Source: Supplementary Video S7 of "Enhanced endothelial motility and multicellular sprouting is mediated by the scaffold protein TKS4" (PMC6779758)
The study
The authors silence the Tks4 gene with siRNA in primary human endothelial cells and use time-lapse microscopy and image analysis to test what this does to cell movement and multicellular sprouting in different culture environments. Tks4 is known as an organizer of the cytoskeleton in lamellipodia and podosomes.

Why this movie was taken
It is part of a sprouting assay used as an in vitro model of angiogenesis. Human umbilical vein endothelial cells (HUVEC) were gathered into aggregates (about 2000 cells seeded per well), embedded in 3 mg/ml fibrin gel and kept in endothelial medium with added bFGF, VEGF, PMA and ascorbic acid. Left panel: control siRNA ("control-si"). Right panel: Tks4-specific siRNA ("Tks4-si"). Phase contrast, 10x objective, no fluorescent marker; one image per hour, printed clock 0 to 72 h. Scale bar 100 µm.

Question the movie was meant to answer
Do the aggregates form multicellular sprouts in the gel, and does silencing Tks4 make any difference to their number, timing or speed of extension?

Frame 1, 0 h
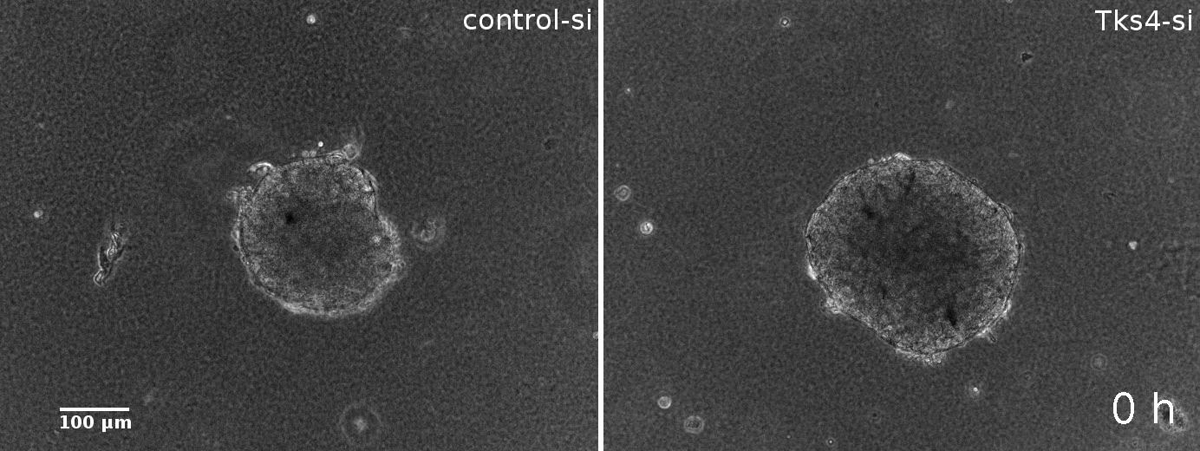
Endothelial cells line blood vessels, and when stimulated they can leave a quiet sheet and invade surrounding matrix as a connected cord, the first step of angiogenesis. Here HUVEC clustered by their own cell-cell adhesions sit in fibrin, the provisional matrix of a clot. VEGF and bFGF supply the growth and migration signal, and PMA activates protein kinase C, which in other endothelial work promotes podosomes and matrix proteolysis. To sprout, a leading cell must grip fibrin through integrins, extend actin-rich protrusions, clear or push a path, and keep its followers attached. Tks4 organizes actin in lamellipodia and podosomes, so silencing it tests whether that machinery is needed for invasion.

At 0 h neither aggregate has invaded. Both are compact and rounded with a sharp border against the gel, as expected of cells holding tightly to each other, and their dark centres reflect many stacked cell layers. The few bumps at the rims, more obvious on the control, are probably loosely attached cells rather than sprouts; stray single cells and a small clump lie apart in the gel. The Tks4-si aggregate is larger, roughly 300 µm across against about 230 µm, so it may simply have more cells available to sprout, a caveat when comparing one aggregate of each.

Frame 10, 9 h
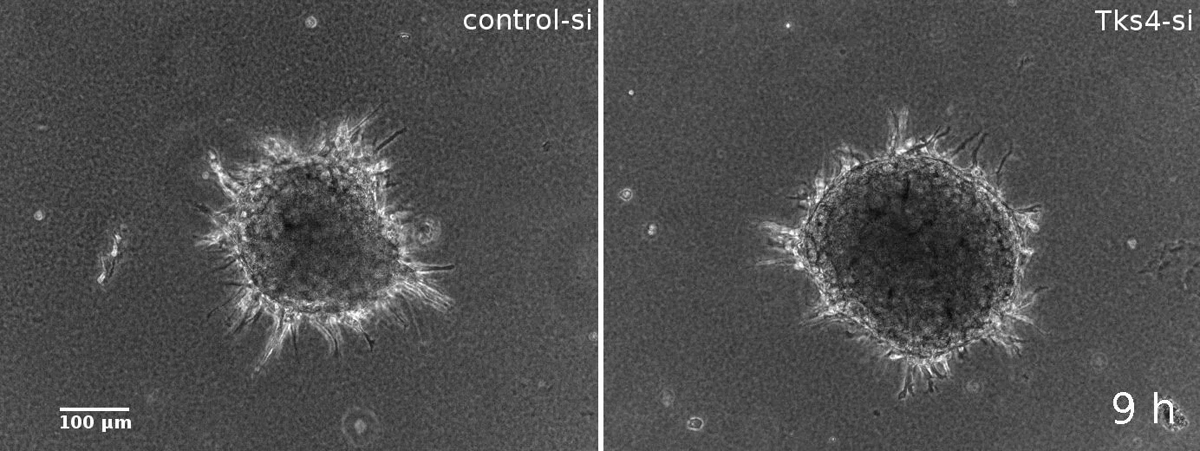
Cells at the surface of both aggregates have begun invading the fibrin, changing from a smooth adherent rim to a crown of thin, radial protrusions. Control cells send out the first spikes by 2 h and add and lengthen them steadily, the longest reaching roughly 80-100 µm by 9 h. Tks4-si cells show only a few points and short spikes through 4 h, then extend clearly from 6 h, reaching about 60-70 µm. Around the whole rim the typical reach at 9 h is about 45-50 µm in control and 30-35 µm in Tks4-si. Such an early start points to actin-driven extension by cells already at the rim, probably gripping fibrin through integrins, rather than growth by division. Most spikes are about as long as a single stretched endothelial cell, so these are probably leading cells, not yet multicellular sprouts.

Silencing Tks4 has therefore not blocked initiation here; the lag of about 2 h could reflect weaker protrusive machinery or simply differences between two aggregates. Some control rim bumps I called loosely attached cells did become sites of outgrowth.

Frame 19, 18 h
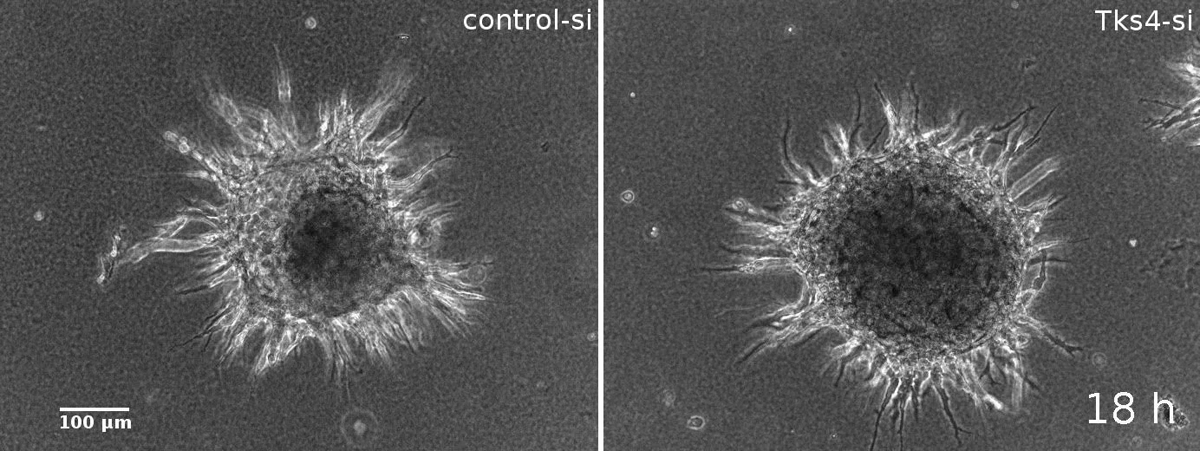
Both aggregates are shifting from rim protrusions to deeper invasion, with cell bodies now following the leading cells. Control outgrowths thicken into bundled strands that reach about 100-160 µm from the rim. One advances at roughly 15 µm/h from 14 h and meets the isolated clump by 18 h. Such lengths exceed one stretched cell, so some are probably now multicellular, though phase contrast does not resolve each cell boundary.

The control's dark core shrinks, mostly on one side, where a paler zone of distinguishable cells replaces it. Cells are probably leaving the stack and spreading outward, though contraction of the core could contribute.

Tks4-si cells also extend many strands, the longest about 150 µm, and their typical reach has nearly caught up, about 90-95 against 90-100 µm. The control has still covered roughly 20% more gel for each length of starting rim, because many Tks4-si strands are thinner and more widely spaced. The larger Tks4-si core has not thinned. Another sprouting mass enters its field from 12 h, further evidence that invasion persists under Tks4 siRNA; knockdown level is not visible here.

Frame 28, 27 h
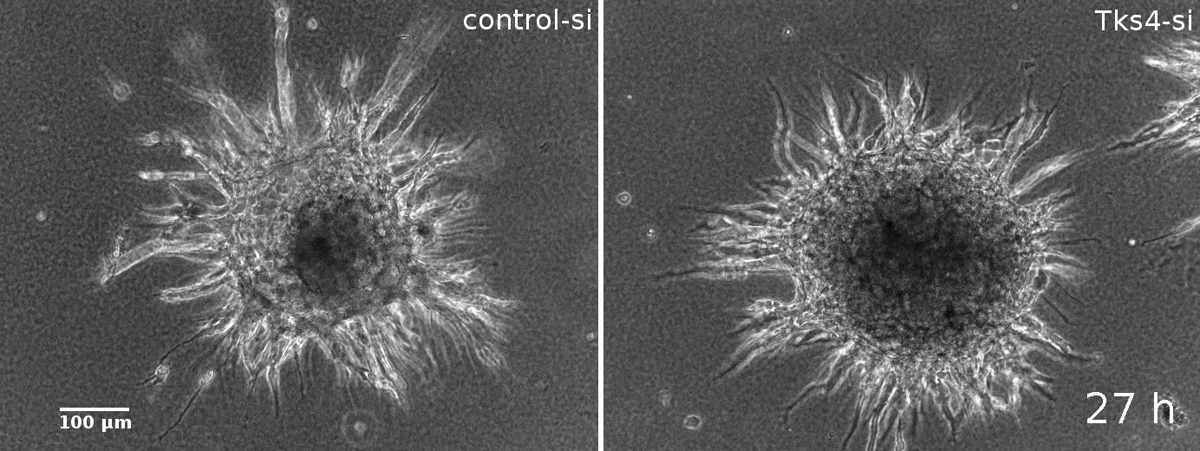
Both aggregates are now extending sprouts by collective invasion, with following cells feeding the strands while their tips push on. The longest upright control strand lengthens by about 60 µm, mostly before 22 h, to at least 200 µm from the rim, where it reaches the edge of view. The strand that met the clump slides about 30 µm along it until 22 h, then stalls at its far side, so advance varies sprout by sprout. Some control tips carry rounded cell bodies, and one seems to travel ahead of its strand; it may have detached, or its link may be out of focus.

The control's dark core narrows further, to about 135 µm, as paler, distinguishable cells replace its margin, consistent with continued emigration from the stack.

Tks4-si strands lengthen and thicken too, the longest reaching about 215 µm, but typical tips advance more slowly, about 3.5 against 5 µm/h in control. By 26-27 h one aligns with, and seems to meet, a strand from the neighbouring mass; depth could mimic contact. Tks4-depleted cells, if knockdown holds, can therefore sustain extension. Tks5 may partly compensate: elsewhere, extra Tks5 restored podosomes lacking Tks4, but not matrix degradation (PMC7663256).

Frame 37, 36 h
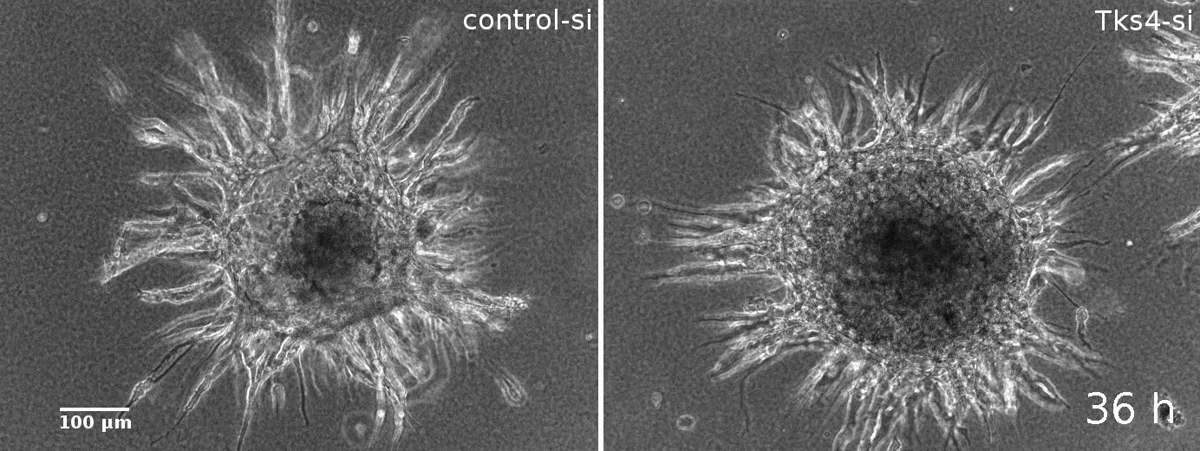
Sprouting is shifting from rapid extension to slower filling-in: cells keep feeding and thickening existing strands, while typical tips in both aggregates gain only about 20 µm, roughly half as much as in the previous 9 h. On the control's upper flank, strands still lengthen by roughly 50 µm, but the strand that met the clump remains stalled. The longest Tks4-si strand gains about 30 µm by 31-32 h and then loses it by 34 h, while two neighbours advance about 50 µm, to roughly 220 µm from the rim. The longest control strand runs out of view, so maximum lengths cannot be compared.

Leading cells also lose their followers. In the control, a tip cell or small group separates at 28 h, moves about 80 µm by 30 h, then stops and slips slightly back. Beside the Tks4-si strands, a cell seems to leave the tips at 29-30 h, travels about 70 µm while changing between elongated and rounded shapes, and returns to them by 34-35 h. Tips therefore probably balance protrusion against contraction and adhesion to followers.

By 34-36 h thin processes from the Tks4-si rim and the neighbouring mass line up as bridges. The control core barely shrinks, whereas the Tks4-si core pales at its margin. Silencing leaves collective invasion visibly intact here.

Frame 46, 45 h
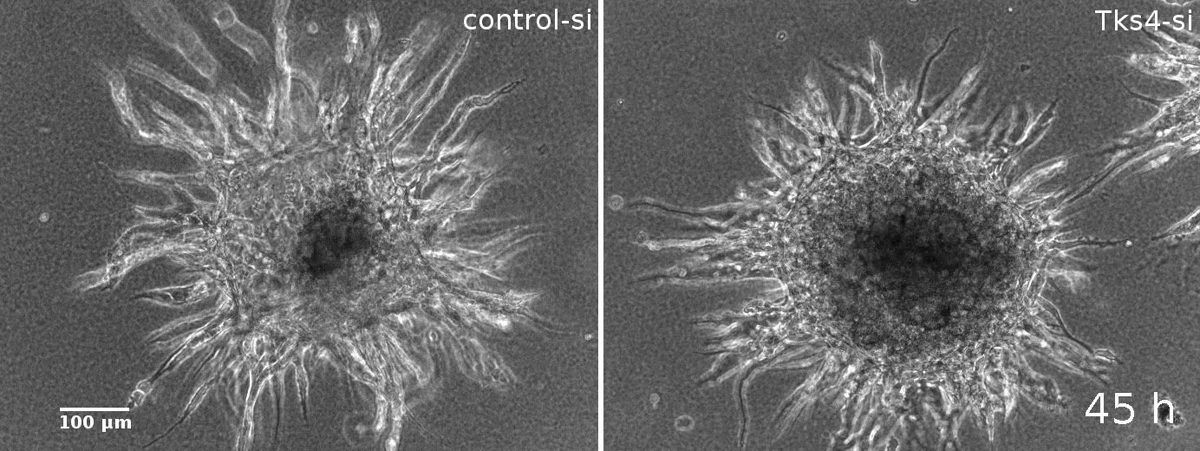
Sprouts in both aggregates keep extending at the slower pace, but unevenly, with some stalled strands starting again. A thin control strand advances about 60 µm, mostly after 39 h, and the strand that had stalled at the clump pushes about 35 µm beyond it after 41 h. The upper control cords become longer and broader. Their paired bright borders might suggest early lumens, but halo and defocus could produce the same look.

Separation from followers proves reversible. The detached control cell or group moves back about 30 µm and shows two rounded bodies at 39-40 h, perhaps from division, while a strand extends out and meets it by 41-42 h. A second control cell, ahead of its strand since 22 h, is reached in the same way by 39-42 h, and the pair then look like one continuous cord.

The control core shrinks slightly again after 42 h, probably as more cells leave the stack. Tks4-si cells still push out too: individual flank strands gain roughly 30-40 µm, and the bridges to the neighbouring mass thicken. Tips can therefore still restart under Tks4 siRNA, although the control's upper strands now look longer and thicker.

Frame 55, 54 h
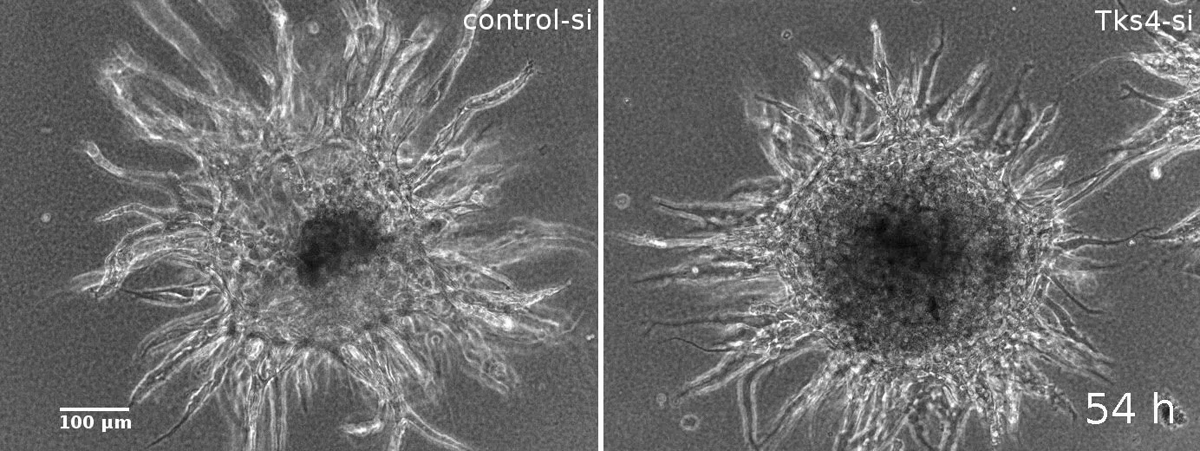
Sprouts in both aggregates are still remodelling, but growth is now selective: some tips advance while neighbours stall or withdraw. In the control, one flank strand lengthens by roughly 60 µm, and a bundle on the opposite flank advances until it leaves view, mostly by 50 h. The thin strand that restarted earlier gains only about 20 µm but broadens, with cell outlines between its borders, suggesting that followers catch up as the tip slows; a lumen remains unproven. A lower strand branches: a thin process on its side, faint at first, lengthens and by 54 h has thickened into a strand that runs out of view. Its growth from the shaft favours a true branch over two sprouts crossing in depth, with cells probably following the first process outward.

Tks4-si cells behave similarly. One thin strand reaches roughly 65 µm further, another advances about 40 µm with a bright cell body near its tip, and an adjacent strand shortens by about 35 µm after 50 h. Neither dark core shrinks much further, so extension probably draws mainly on cells already outside it, by movement, stretching or unseen division. Tips under Tks4 siRNA still advance and retract late, as in control.

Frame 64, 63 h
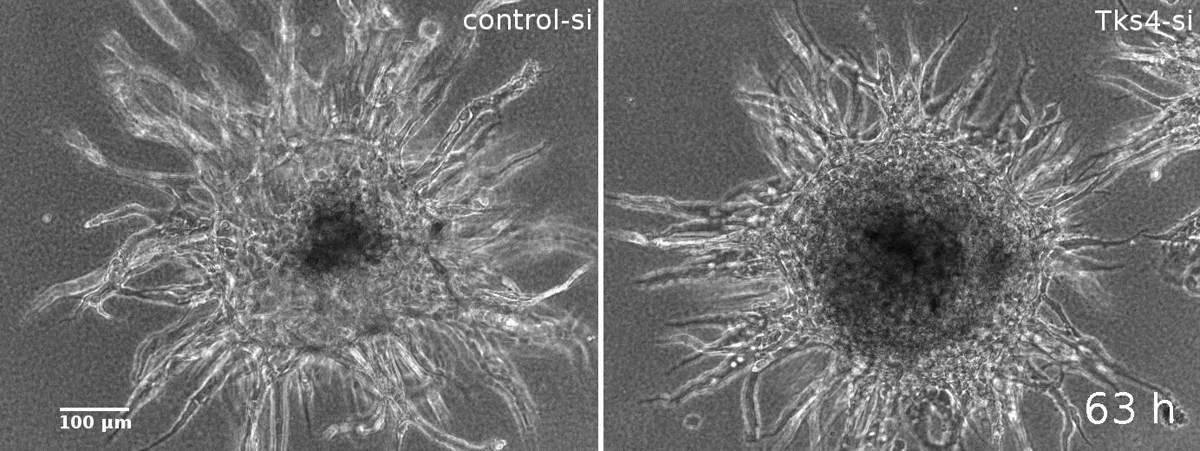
Both aggregates are still turning isolated sprouts into a more connected, multicellular network, with extension and withdrawal running side by side. In the control, a lower-flank strand advances roughly 70-80 µm, mostly by 58 h, and its tip seems to meet the tip of the new branch at 58-60 h. The contact fails: the branch tip draws back about 60 µm by 63 h and rounds, so touching tips do not always stay joined. The strand I followed earlier keeps its tip nearly still while its shaft widens, separate cell outlines appear, and a side strand seems to join it after 60 h. Followers are probably arriving or rearranging there; the widening pale interior would also suit early lumen formation, but phase contrast cannot prove a cavity.

Tks4-si tips also remain active: one flank strand reaches a rounded cell ahead of it and continues past until it leaves view, gaining about 70 µm, while some upper strands lengthen by up to 50 µm. An upright strand loses its tip cell at about 60 h; the cell breaks into fading fragments, perhaps by death, while the shaft remains and shortens by about 20 µm.

Neither dark core changes clearly. Late invasion therefore persists under Tks4 siRNA, though knockdown may have weakened by now.

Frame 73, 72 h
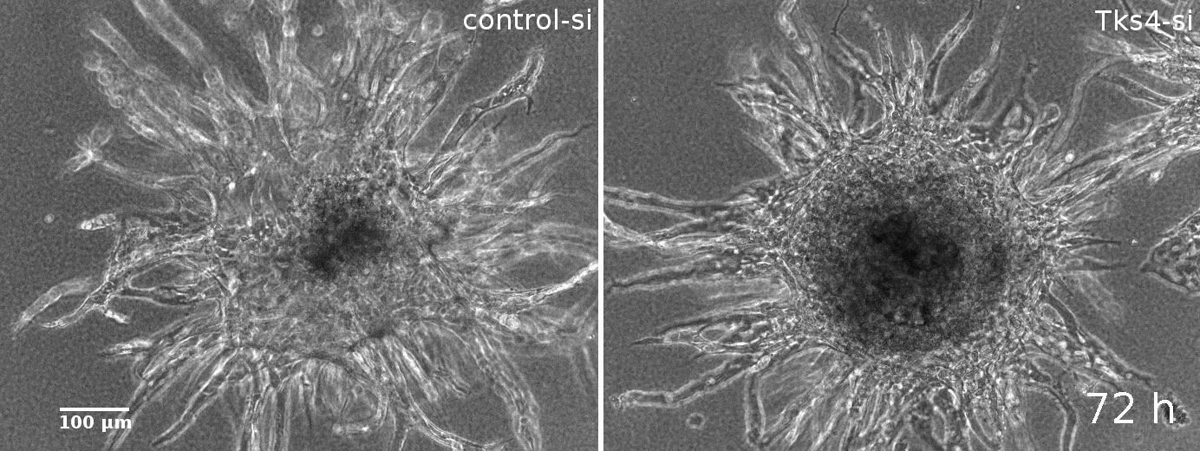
Both aggregates end as branching, still-active networks, with tips exploring new directions while established strands thicken. In the control, one right-flank strand extends roughly 65 µm. Its wide, slow neighbour instead grows a side spike just behind the tip from about 66 h, and the spike persists. This probably marks a second site of actin protrusion competing with the stalled tip. A left-flank tip fans into several spikes while drawing back about 20-30 µm, consistent with losing a single leading direction.

Tks4-si cells still invade: a lower-left strand gains about 50 µm and thickens, while a lower-right tip draws back about 40 µm by 66 h and regains only half of it. On the flank facing the neighbouring mass, a strand from each side extends, and by 68-69 h they appear continuous, forming a curved bridge that thickens by 72 h; older bridges beside it persist. A thinner link on the same flank parts by about 65 h, so contacts form and fail.

The Tks4-si core remains larger and denser, perhaps because it started bigger. Across 72 h Tks4-si sprouting began about 2 h later and covered roughly 15-20% less gel per length of starting rim, with both fields cut by the frame. Tks4 is therefore not essential here, but a modest contribution is possible; one pair cannot settle it.

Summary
Endothelial aggregates sprout when surface cells grip fibrin, extend actin-rich protrusions and draw attached followers behind them. VEGF, bFGF and PMA probably drive this by promoting motility and matrix proteolysis, none of which is directly visible here. Both aggregates began compact at 0 h. Control cells sent out spikes by 2 h; Tks4-si cells showed a few early points and extended clearly from 6 h. By 18 h both had a crown of strands, some longer than one stretched cell and probably multicellular, while the control's dark core shrank as its cells spread outward. Typical reach was then nearly equal, but the control pulled ahead again at 18-27 h (about 5 against 3.5 µm/h). After 27 h tips in both advanced at roughly half their earlier pace, and neighbours advanced, stalled or withdrew through 72 h. Followers appeared to thicken established strands, some cells detached and rejoined, and Tks4-si strands linked with those of a neighbouring mass from about 34 h. Both aggregates ended as dense, branching outgrowths, the Tks4-si one retaining a larger, darker core.

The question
Partly answered. Both aggregates form sprouts that are probably multicellular (18-72 h), so Tks4 siRNA does not abolish sprouting here. The control is nevertheless ahead: it starts about 2 h earlier, its tips typically reach 45-50 against 30-35 µm at 9 h and about 130-145 against 120-125 µm at 27 h, and from 18 h it has covered about 15-30% more gel per length of starting rim. The longest strands are similar where both can be measured (at least 200 against about 215 µm at 27 h), and late lengths are cut by the frame. Overlap prevents a reliable sprout count. The companion movie of microvascular endothelial aggregates, more alike in starting size, shows a control lead of about 40% per rim length at 19 h. The two movies agree on reduced sprouting after silencing, but each shows one aggregate per condition and neither shows knockdown, so chance differences cannot be excluded.

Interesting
First, the control's dark core loses about half its area between 9 and 72 h, while the Tks4-si core loses only about a fifth. Tks4 loss might slow cells leaving the stack, but the larger starting aggregate could explain this equally well. Confidence in a Tks4 effect is low; size-matched aggregates with labelled nuclei, imaged in 3D, would test it.

Second, tips pause, restart, detach, retract and rejoin in both conditions. Two control leading cells that had separated were later met by strands (39-42 h), and a Tks4-si cell seems to have left and returned within about 6 h. In aortic sprouts, endothelial cells likewise make U-turns and exchange the tip position (PMC6594931). Extension may depend on a changing balance between protrusion, contraction and adhesion to followers. The behaviour is clear, its cause a guess; imaging F-actin and VE-cadherin while mildly inhibiting myosin would test it.

Third, some control strands widen from 45 h, with paired borders and paler interiors while their tips are slow. This could be early lumen formation, or only followers arriving, with phase halo adding to the effect. Confidence in a lumen is low; confocal sections stained for podocalyxin, VE-cadherin and nuclei would show whether a cavity exists.

